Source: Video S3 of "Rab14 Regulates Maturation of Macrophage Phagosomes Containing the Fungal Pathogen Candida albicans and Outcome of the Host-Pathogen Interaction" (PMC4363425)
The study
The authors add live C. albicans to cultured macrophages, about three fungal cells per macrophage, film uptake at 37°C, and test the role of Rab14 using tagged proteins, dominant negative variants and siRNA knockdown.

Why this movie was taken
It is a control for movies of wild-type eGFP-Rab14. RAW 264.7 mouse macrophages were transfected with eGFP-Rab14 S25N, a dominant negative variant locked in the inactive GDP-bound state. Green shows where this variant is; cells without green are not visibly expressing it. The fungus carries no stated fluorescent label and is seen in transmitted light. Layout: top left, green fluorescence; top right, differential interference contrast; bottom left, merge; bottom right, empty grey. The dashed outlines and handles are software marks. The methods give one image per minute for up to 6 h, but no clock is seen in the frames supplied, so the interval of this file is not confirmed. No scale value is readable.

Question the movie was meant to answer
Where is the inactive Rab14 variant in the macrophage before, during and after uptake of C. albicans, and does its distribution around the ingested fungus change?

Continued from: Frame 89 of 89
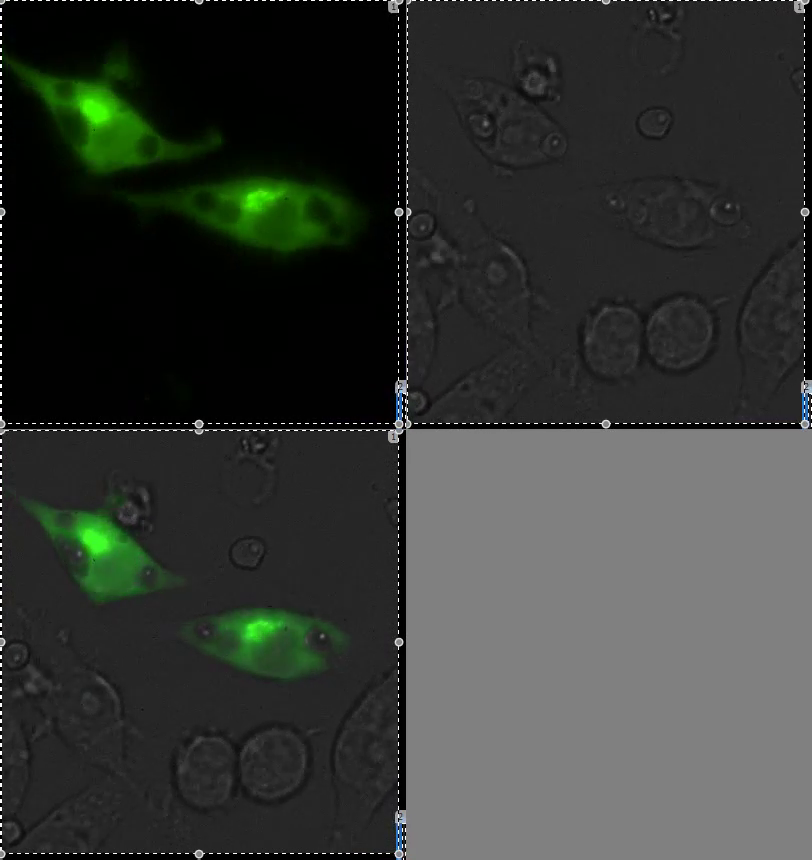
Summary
Macrophages capture fungi with actin-driven protrusions and close membrane around them. Wild-type Rab14 cycles between GDP-bound cytosol and GTP-bound membranes; S25N probably blocks its activators. Times are frame numbers (nominally minutes, unconfirmed).

In frames 1–42, two expressing macrophages repeatedly touched, dragged and lost yeast. Apparent uptake at frame 39 stayed unproven. By frame 51, gaps in eGFP-Rab14 S25N coincided with yeast-like bodies in both cells, supporting uptake. A second gap holding a round body appeared in the lower cell at 54, and more in the upper cell by 60–65. Between 71 and 82, the lower cell wrapped a yeast at its opposite end, passing from notch to enclosed gap, and by 89 probably drew in a small adjacent body. At 83 the gap around one yeast in the upper cell abruptly widened, possibly by phagosome swelling.

Throughout, the variant filled the cytoplasm and new protrusions, with a bright juxtanuclear pool that changed shape but stayed beside the nucleus. Among unlabelled cells, one divided (25–29), and another blebbed and collapsed (48–49). Both expressing cells stayed motile to the end, so visible expression did not stop protrusion or, probably, engulfment.

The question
Largely answered for these two cells. Before uptake (frames 1–42), inactive Rab14 is diffuse in the cytoplasm with a juxtanuclear pool. During probable uptake (47–54 and 71–82) it surrounds the fungus only at cytoplasmic brightness. Afterwards (51–89), yeast-filled gaps persist without a bright ring, apart from a small bright spot between two phagosomes. Its distribution around ingested fungi therefore shows no detectable change beyond exclusion from the phagosome interior; frames 51, 82 and 89 show this best.

The companion movies of wild-type eGFP-Rab14 look different: rings and spots mark the border of ingested fungi, and the rings measured in one cell are about 1.3–1.5 times as bright as the adjacent cytoplasm. Around the yeast captured late here, that ratio is about 1.0–1.1. This supports GTP loading as a requirement for recruitment, as does the lack of S25N on chlamydial inclusions that wild-type Rab14 decorates [PMC2989924].

Sealing is unproven, bright cytoplasm could hide weak or brief recruitment, and the thin front of the lower cell is hard to judge. Only two cells were followed, and this movie neither tests Rab14's function nor measures phagosome maturation.

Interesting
1. The GDP-locked variant keeps a juxtanuclear pool, lobed at frame 21 and ring-like by 65. In HeLa cells S25N is trapped at the Golgi [PMC2989924], so some is probably bound to Golgi membrane here, perhaps through an activator. I am fairly confident of a real pool, less so of its identity. Confocal imaging with Golgi and transferrin-receptor markers, eGFP alone and photobleaching would test this.

2. Contact often failed before uptake: yeast touched from frame 14 were not visibly enclosed until about 51. In J774.1 macrophages, engulfment of wild-type *C. albicans* after contact took 6.7 min on average, 95% within 15 min [PMC3305454]. If frames are minutes, uptake here was slow to start, but wrapping at 76–81 was not. Weak receptor engagement or the variant itself could cause this; two cells cannot separate them. Compare contact-to-closure times with wild-type and eGFP-only cells, using an actin reporter and an outside-only fungal stain.

3. No clear hyphae appear, even among free yeast. In other work *C. albicans* commonly germinates at 37°C in serum, so a short interval, the medium or the starting culture may explain this better than macrophage restraint. I am confident for the labelled cells, less so elsewhere. Confirm timestamps and film the fungus alone in the same medium.

